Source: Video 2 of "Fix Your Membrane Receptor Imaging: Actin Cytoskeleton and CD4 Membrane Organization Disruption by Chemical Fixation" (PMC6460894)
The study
The authors compare the same COS7 cells before and after chemical fixation, under different buffers and temperatures, to test how the fixation protocol affects the actin cytoskeleton, membrane proteins and cell motion.

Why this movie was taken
It is one of four movies of live cells filmed while fixative is added, two with warm and two with ice-cold fixative. This one shows a region chosen for its lamellipodia; the fixative is 4% paraformaldehyde (PFA) pre-warmed to 37 °C, in PEM buffer according to the methods, which replaces the culture medium at t = 0 min. Imaging is phase contrast with white LED light, in greyscale, with no fluorescent marker. Single panel, 80 frames, one every 15 s; the printed clock runs from -4.75 to 15.00 min, so frames with negative times are before the fixative. Image sequences for the movies were corrected for drift and bleaching. Scale bar 5 µm.

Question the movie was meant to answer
Does the movement of lamellipodia change when warm fixative is added, and if so, how and over what time?

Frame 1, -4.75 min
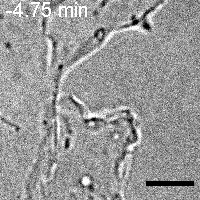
These are the thin margins of living COS7 cells, a fibroblast-like monkey kidney line, still in warm culture medium nearly five minutes before fixative arrives. In such cells, a lamellipodium is a flat sheet of branched actin: Arp2/3 nucleates filaments that polymerise against the membrane and push it outward, while retrograde flow and myosin contraction pull the network back. Where the sheet adheres poorly, it lifts and folds into ruffles. All this needs ATP and constant filament turnover. PFA crosslinks proteins, mainly through their amines, so the experiment asks how quickly that machinery is locked and whether the edge moves or deforms first.

Two kinds of edge border the cell-free area. The lower lobe has an angular, folded margin with paired dark and bright contours, the phase signature of thicker, probably ruffling membrane, so it is the likeliest site of active protrusion. Above it, a smooth, concave edge runs up to a dense junction-like point, a shape typical of a margin held under tension between adhesions, probably by a contractile actin bundle. The long line where the two meet may be a cell–cell boundary or overlap. The small round bodies are probably vesicles or other organelles. One frame cannot show motion; the coming pre-fixation frames provide that baseline.

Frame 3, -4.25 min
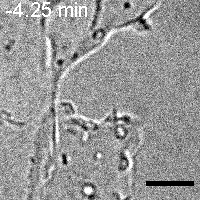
The lower lobe is actively ruffling, which supports the earlier guess: its edge reorganises within 30 s without clear net advance. The folded rim breaks into separate curls and short ridges behind the margin, while the lobe's pointed upper corner gives way to a rounded bulge. On the side facing the cell-free area, the margin becomes faint, as expected if the thick fold has moved off and left a thin sheet. Probably actin still polymerises at the membrane while weakly attached parts lift and are carried rearward.

Two ring-like profiles, the upper about 1.4 µm across, now lie just behind the edge. They could be ruffles closing into macropinosomes, or simply curled folds. Deeper in the lobe, the large phase-bright body moves about 1 µm away from the leading edge, consistent with an inward-moving vesicle. The concave upper edge keeps its shape while small organelles beside it shift, so the cytoplasm is mobile even where the margin is stable.

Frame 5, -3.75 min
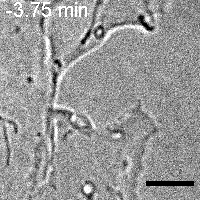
The lower lobe switches from mainly ruffling to protruding: its outer corner advances about 1.5–2 µm in 30 s as a faint, angular sheet. The low contrast suggests a thin lamellipodium, in which actin assembly at the tip probably now outpaces retrograde flow and adhesion holds the sheet down better. The ruffles behind it wane. Both ring-like profiles shrink to small remnants, the upper one drifting slightly rearward, which favours unfolding curls over stable macropinosomes, although closed vesicles leaving focus could look similar. Next to the cell contact, another fold remains and forms a loop about 2 µm long, so protrusion and ruffling coexist in one lobe.

The concave edge keeps its curve, but its far end reshapes as a thin process disappears and a thick, short fold remains, so that anchor is less fixed than I suggested. Inside this cell, a dark thread, probably a mitochondrion, extends or slides about 1.5–2 µm toward the cell contact. Organelle motion is thus part of the live baseline.

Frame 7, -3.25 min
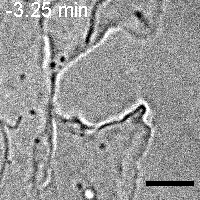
The lower lobe's protrusion stalls, and its thin sheet becomes a thick, probably lifting rim. The strong paired contour appears first along the middle of the margin, then reaches the outer tip within about 15 s and ends there in a hook. The outer corner pushes slightly further, then withdraws by roughly 1 µm, and the margin beside the cell contact also draws back. Probably retrograde flow and tension now outpace assembly where adhesion is weak, so my earlier suggestion that adhesion held the sheet down better applied only briefly. The loop-shaped fold shrinks to a remnant, again more like a ruffle collapsing than a stable macropinosome.

The upper cell does the reverse at its far corner: a faint sheet spreads up to about 1 µm beyond the old rim while the thick fold moves rearward and thins, consistent with new protrusion in front of a retreating ruffle. Neighbouring margins thus cycle independently. The ring-shaped organelle behind the concave edge vanishes, probably by leaving focus or moving away.

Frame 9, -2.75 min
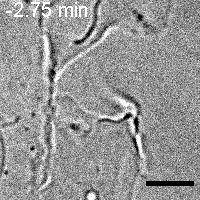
The lower lobe redistributes its activity within 30 s: one side pulls in while another spreads. Its outer side draws inward by about 1.5 µm as a thick rim forms there, most of this by -3.00 min, probably where tension and retrograde flow overcome weak adhesion. Meanwhile the thick upper rim flattens into a faint sheet about 1 µm further forward, so the stall I described was brief. By -2.75 min its outer half has thickened again and the tip has become a branched fold with reversed contrast, as if the membrane had lifted and turned over.

Next to the cell contact, a thin sheet keeps advancing, about 2 µm in all, consistent with sustained actin assembly. The old ruffle stays behind it as a dark body with a small loop, either a collapsing fold or a forming macropinosome.

In the upper cell, the concave edge holds its curve while the probable mitochondrion bends and its tip extends over 1 µm toward the contact.

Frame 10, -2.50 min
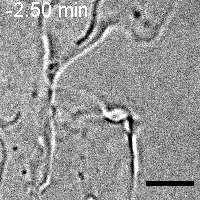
The lower lobe is retracting along its outer side while it still protrudes beside the cell contact, so the two processes again coexist in one margin. In 15 s the outer margin draws in by about 0.5–0.7 µm along a continuous thick rim, and the outer tip falls back roughly 1 µm. Probably actomyosin tension and retrograde flow act on a weakly attached edge. The branched fold at the tip closes into a lens-shaped loop about 2.5 µm long as its front branch sweeps rearward onto the rear one. This fits a lifted ruffle folding back; whether it seals into a macropinosome cannot be told yet.

Beside the cell contact, the old ruffle's dark body and loop fade almost completely, favouring a collapsing fold, though leaving focus is possible. The faint sheet ahead of it advances by about 1.2 µm at mid-span, close to 5 µm/min, so actin assembly probably still outpaces flow there.

The upper cell's far corner also protrudes: a rounded, thin sheet is outlined up to about 1.5 µm beyond the old fold, which shrinks to a compact body. Its concave edge holds.

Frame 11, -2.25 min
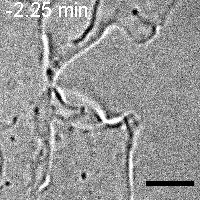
The lower lobe returns to strong ruffling beside the cell contact, while its outer side keeps retracting. At the contact, the faint thin sheet stops advancing: its margin becomes much more distinct and draws back about 0.5 µm at mid-span, while its inner end still reaches nearly to the junction with the upper cell. Short folds appear behind it, one a paired ridge over 1 µm long. All this takes 15 s, so the sheet is probably lifting and buckling as retrograde flow overtakes assembly.

The lens-shaped loop loses its front branch and becomes one thick fold, roughly 0.5 µm further back. Its open space disappears without leaving a visible vesicle, which favours a collapsing ruffle over macropinosome sealing. The outer margin withdraws another 0.5 µm or so, but a faint thin sheet bulges beyond the fold at the tip, possibly local re-protrusion.

The upper cell's far corner thickens along its rim with little advance, so its spreading probably pauses and begins to ruffle. Organelles still shift.

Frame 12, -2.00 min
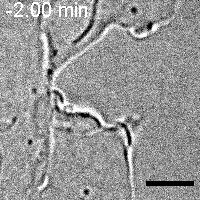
The lower lobe's sheet beside the cell contact now folds back, as the lifting and buckling suggested: its faint margin withdraws by about 1–1.5 µm in 15 s and becomes one continuous thick rim. The short ridges behind it are swept up or flatten, and a looped fold forms right at the contact. At roughly 5 µm/min, this probably combines retrograde flow with the sheet peeling and curling back, because in many cells lamellipodial flow alone is slower.

At the tip, a thick, hooked fold with reversed contrast suggests overturned membrane, with only a faint sheet persisting beyond it. The upper outer margin draws in slightly while its lower part holds, so retraction there is becoming local.

The upper cell's far corner follows its own cycle: its rim thickens and withdraws about 0.5 µm, while thin membrane alongside spreads outward. A vesicle-like body in the lobe, if the same one, moves about 1.7 µm inward, fast enough for motor transport.

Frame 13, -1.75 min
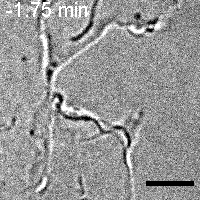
The lower lobe's rim is still being carried rearward, but more slowly, while its tip protrudes again. Along the contact side, the thick fold moves back only about 0.3–0.5 µm in 15 s, less than half the previous step. Its bright band widens and breaks up, with faint membrane ahead of it, so a thin sheet may be re-forming in front of the collapsing ruffle. At the contact itself, the looped fold tightens into a small hook and pulls away from the upper cell's junction, probably as curled, weakly attached membrane is drawn in.

At the outer tip, the faint sheet becomes a fan reaching about 1.5–2 µm beyond the nearly stationary hooked fold, which supports the suspected re-protrusion: new actin assembly probably starts from a base the old ruffle has not left.

The upper cell's corner fold crumples into compact curls, while its concave edge holds. Beside the contact, a vesicle-like body, if the same one, travels about 1.2 µm toward the junction.

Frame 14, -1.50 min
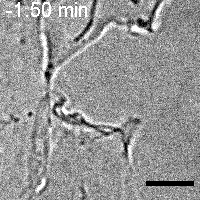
The lower lobe is breaking up its thick rim while thin membrane spreads ahead of it, so collapse and renewed assembly overlap within 15 s. Along the contact side, the single heavy fold splits into thinner strands, the rearmost about 0.3 µm further back. A new margin bridges the notch before the tip, leaving a narrow slit between the strands. This supports the suspected re-forming sheet: actin probably pushes out fresh membrane while retrograde flow carries the old ruffle back. The hook at the contact withdraws roughly another 0.5–1 µm and uncurls outward.

At the tip, the hooked fold largely flattens, while the fan's front thickens and draws back nearly 1 µm, so its protrusion was brief. The outer margin below fades, possibly as its rim flattens into a thin sheet.

In the upper cell, the corner curls merge into a compact body and a thick, straight rim appears alongside, probably lifting membrane. The concave edge still holds, and the probable mitochondrion's tip pulls back about 0.5 µm.

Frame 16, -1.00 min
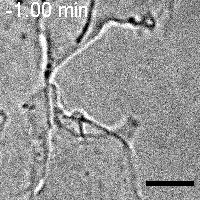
The lower lobe re-protrudes along the cell contact, confirming that new sheet was forming ahead of the collapsing ruffle. By -1.25 min, fresh membrane bridges the gap left by the withdrawn hook and reaches the junction with the upper cell. By -1.00 min, part of this edge has drawn back about 0.5 µm, so assembly is already losing ground there. Behind it, the narrow slit widens into a compartment of folds about 2 µm deep: the rear strand moves inward by nearly 1 µm in the first 15 s, then slows, while a cross-ridge sharpens. Probably retrograde flow carries the old ruffle back as the sheet between buckles.

The tip's fan stays ahead, nearly stationary, while the hook behind it smooths into a continuous curved rim, and the outer side spreads slightly.

In the upper cell, the straight rim collapses within 15 s, and a faint sheet then appears up to 1.5 µm beyond it. A ring about 1 µm wide at the corner could be a curl or a forming macropinosome. Its concave edge holds.

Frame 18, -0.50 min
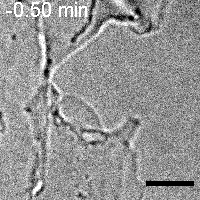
The lower lobe throws out a new sheet along the cell contact just after its old rim has crumpled there, so collapse and protrusion are seconds apart. By -0.75 min the cross-ridge and the folds near the contact have contracted into small curls with little advance. In the next 15 s, a faint, arched margin appears about 1.5–2 µm ahead, anchored at the junction and at the base of the tip's fan. At 6–8 µm/min, this probably combines fast actin assembly with lifted membrane unrolling forward.

Behind it, the fold compartment pinches into a closed-looking loop about 2.5–3 µm long that stays nearly in place, a better macropinosome candidate than the earlier ones, though sealing is unproven. The dark rim behind the fan fades as the fan persists.

The upper cell's corner ring opens into a spreading sheet whose rim then thickens, so that ring was probably a curl. The concave edge still holds. With fixative 30 s away, both cells remain fully motile.

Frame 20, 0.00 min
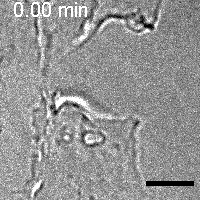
The lower lobe is still remodelling as the clock reaches fixative addition. By -0.25 min its faint arched sheet becomes a thick, continuous rim, pulled back slightly, which fits a new lamellipodium lifting into a ruffle. By 0.00 min this rim has barely moved along the contact side, but new margin fills the notch before the tip, advancing about 0.5–1 µm in 15 s, so actin assembly probably continued there for at least part of that interval.

Behind the edge, the closed loop separates from the surrounding folds and rounds up to about 2.4 by 1.6 µm, which strengthens the macropinosome reading. A second ring-like body appears beside it, possibly another forming vesicle.

The upper cell's corner keeps folding. Its concave edge fades near the contact, and the probable mitochondrion reverses contrast, abruptly at 0.00 min; a focus shift during fluid exchange could cause both, so neither proves retraction or a PFA effect. The same disturbance suggests that fluid was already being exchanged when this frame was taken. Movement up to it had not clearly arrested.

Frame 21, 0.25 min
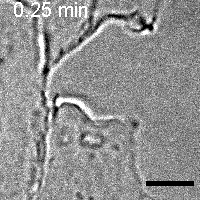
Both cells' edges stop within the first 15 s after the clock's zero. The lower lobe's arched rim, the margin filling the notch before the tip and the upper cell's corner curls all stay within about 0.1–0.2 µm of where they were, and most of what remains looks like a slight shift of the whole field. In each of the preceding 15-s steps, much of the lobe's edge moved by more than 0.3 µm; now almost none of it does. The arched rim had already paused, but the notch margin and the corner were still changing up to zero, so a normal pause would have to hit separate margins of two cells at once. Warm PFA has therefore probably begun to halt actin turnover and contraction, although one interval cannot show that the stop lasts.

The upper cell's concave edge and probable mitochondrion regain their sharp outlines and original contrast, which supports a transient focus shift during medium exchange. That edge therefore did not retract at 0.00 min. Since focus changed, the fading of the second ring-like body, the outer margin and the dark wedge behind the notch should not be read as biology.

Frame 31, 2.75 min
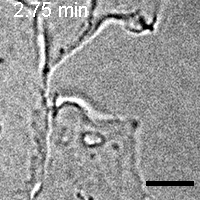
Both cells stay arrested from 0.25 to 2.75 min: protrusion, ruffling and retraction have all ceased. The lower lobe's rim, notch margin and tip and the upper cell's corner curls show no frame-to-frame movement, and over the whole interval they keep their places to within about 0.1 µm, whereas before fixative they moved 0.5–2 µm in 15–30 s. A pause in one rim cannot explain two cells stopping together for this long. Warm PFA probably crosslinks actin and its regulators in place, stopping assembly and myosin pull without visible collapse of the sheet. That need not mean the cytoplasm is fully fixed: in HeLa cells, cytosolic protein stayed mobile for over an hour in formaldehyde (PMC6288139).

Only contrast changes slowly. The concave edge and the probable mitochondrion beside it lose about a quarter to a third of their contrast, the lower part of the cell–cell contact softens, and the loop becomes more sharply outlined at the same site. These changes occur together while the margins stay put, so focus settling after the medium exchange is the simplest explanation, though incompletely fixed membranes may still relax. The loop's persistence fits a macropinosome, but fixation would also preserve an open fold.

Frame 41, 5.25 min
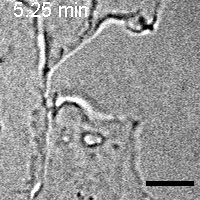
Both cells stay arrested: neither protrudes, retracts or folds a new ruffle over these 2.5 minutes. The lower lobe's arched rim and the upper cell's corner curls keep their positions, as does the tensed concave edge. The actin network therefore appears locked, and the stop, now five minutes old, looks lasting rather than a shared pause. The margin shows no recoil or collapse, so its shape is probably held by crosslinked protein.

Only small changes of contrast continue inside. The dark dot behind the concave edge, which already had a faint tail toward the junction, fades a little and looks more like a short rod, longer by only about 0.2 µm. Nearby, the distal 2–3 µm of the probable mitochondrion loses contrast and at times looks broken. Its contrast rises and falls with that of the neighbouring concave edge, so a slight focus change explains both better than fragmentation does. PFA crosslinks proteins better than lipids, so subtle deformation of organelle membranes cannot be excluded. The lower lobe's loop stays put, neither shrinking nor travelling as a live macropinosome might.

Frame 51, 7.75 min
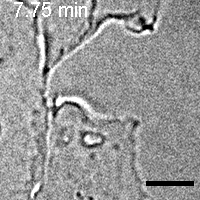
Both cells remain arrested for another 2.5 minutes, now about seven and a half minutes after edge cycling stopped. The lower lobe's arched rim and outer margin and the upper cell's corner curls all keep their places, with no new sheet, ruffle or retraction. The tensed concave edge shows no recoil either, as expected if PFA has crosslinked its actin and adhesions into a lasting scaffold.

Inside the upper cell, the thread I called a probable mitochondrion flickers in contrast along its distal part and in the last of these frames again looks nearly continuous along the concave edge. The edge's own contrast flickers with it, so the broken look probably reflects focus and not fragmentation. The short rod, with its faint line toward the junction, stays at its site. The lobe's loop also stays put without measurable change in size, so nothing here shows transport or swelling.

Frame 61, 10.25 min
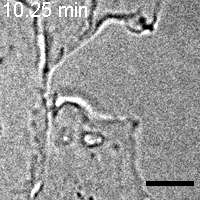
Both cells stay locked for a further 2.5 minutes, about ten minutes after edge cycling stopped. The lower lobe's arched rim, tip and outer margin keep their places, as do the upper cell's corner curls, and the concave edge neither recoils nor bows. Edges that once moved 0.5–2 µm in 15–30 s now show no displacement, which argues against slow residual contraction and fits a crosslinked actin scaffold.

The margins show no lasting loss of contrast either. The concave edge and the lower part of the cell–cell contact look a little fainter in some frames and recover in others, while the arched rim stays equally bright. Such flicker fits small focus changes, and nothing here suggests that the margins are thinning or losing material. The lobe's loop and the short rod persist in place, with no sign of transport, so organelle movement also appears to be stopped.

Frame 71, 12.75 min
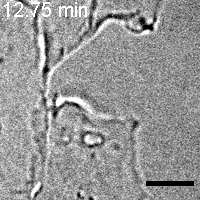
Both cells remain locked, now about twelve and a half minutes after edge cycling stopped. The lower lobe's arched rim, tip and outer margin keep their places, as do the upper cell's corner curls and tensed concave edge. No new sheet, ruffle or recoil appears, so warm PFA has probably crosslinked actin and its adhesions well enough to stop both assembly and slow elastic relaxation at this resolution.

Inside the cells nothing changes that can be told from focus flicker. The lobe's loop keeps its site, size and bright interior, and the small body beside it and the short rod stay where they were. In particular, the loop neither moves inward nor shrinks as a live macropinosome often does, which shows that its transport has stopped but not whether it had sealed.

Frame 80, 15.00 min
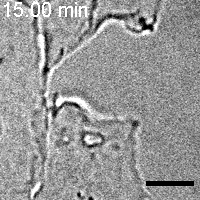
Both cells end the movie still locked, nearly 15 minutes after edge cycling stopped. Over these last 2.25 minutes the lower lobe's arched rim, tip and outer margin, the upper cell's corner curls and its tensed concave edge all keep their places. The loop, the small body beside it and the short rod also stay put, with only flickering contrast, so neither transport nor swelling is evident.

The lamellipodia therefore went from moving 0.5–2 µm in 15–30 s to no clear displacement within about 15 s of the clock's zero, and never restarted. Such a fast, lasting stop in both cells, without recoil or collapse, fits crosslinking that halts actin turnover and contraction together and preserves the live edge shape. Phase contrast does not show actin itself, so loss or rearrangement of filaments inside the sheet cannot be excluded. Whether the loop was a sealed macropinosome also remains unresolved.

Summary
The movie shows two neighbouring COS7 cells whose thin margins are probably driven by actin assembly that pushes membrane out, while retrograde flow, and perhaps myosin tension, draws it back. From -4.75 to 0 min, the lower cell's lobe repeatedly spread thin sheets that thickened into ruffles, folded and withdrew, often by 0.5–2 µm in 15–30 s. New sheet formed ahead of collapsing folds, notably from -1.75 to -0.50 min. The upper cell's far corner cycled separately, while its concave edge kept its curve, probably under tension between adhesions. Organelles also moved.

After warm PFA arrived, the edges of both cells were still by 0.25 min. The arched rim, the tip and the upper cell's corner curls then kept their places to within about 0.1 µm up to 15.00 min, without recoil, blebbing or collapse. PFA crosslinking probably stopped actin turnover and contraction and held the last live shape. The small internal changes that followed were slow shifts and flicker of contrast, best explained by focus.

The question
Yes. Lamellipodial movement changes abruptly: it stops within about 15 s of the clock's zero, with no recovery through 15 min. In each earlier 15-s step much of the lobe's edge moved by more than 0.3 µm; between 0.00 and 0.25 min almost none of it did, and afterwards none. The frames at -4.75, -2.50 and -1.00 min show a different edge shape each time, whereas those at 0.25, 2.75 and 15.00 min nearly match. Neither cell visibly retracts or collapses.

The movie answers clearly for edge movement in this region, but the exact onset lies somewhere between -0.25 and 0.25 min: frames are 15 s apart, the arched rim had paused just before zero, and focus was disturbed at medium exchange. It lacks a medium-only control, and phase contrast does not show whether actin filaments are preserved. In other work on HeLa cells, PFA in PEM preserved the lamellipodial actin mesh (PMC4958280).

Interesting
1. The lower lobe's folds closed into a loop about 2.5 µm long by -0.50 min, which rounded up and was still there at 15.00 min. It could be a macropinosome caught while forming, but fixation would also preserve an open fold. Confidence is low to moderate; fluid-phase dextran with a membrane dye, or electron microscopy of the same cell, would test sealing.

2. The cell–cell contact and concave edge shifted together by roughly 1 µm between -4.75 and -0.25 min, then hardly moved between 2.75 and 15.00 min. The upper cell may have been slowly pulled back at the contact, despite its stable curve. Confidence is low, as drift could remain; fiducial beads and myosin inhibition would help.

3. The edges stopped within one or two frames, yet in HeLa cells formaldehyde took more than an hour to immobilise cytosolic protein (PMC6288139). Halting a lamellipodium may therefore need only partial crosslinking, or an early loss of ATP or signalling. Confidence is moderate for the timing and low for the cause; recovery of bleached actin and an ATP sensor, both followed through warm PFA addition, would separate these.

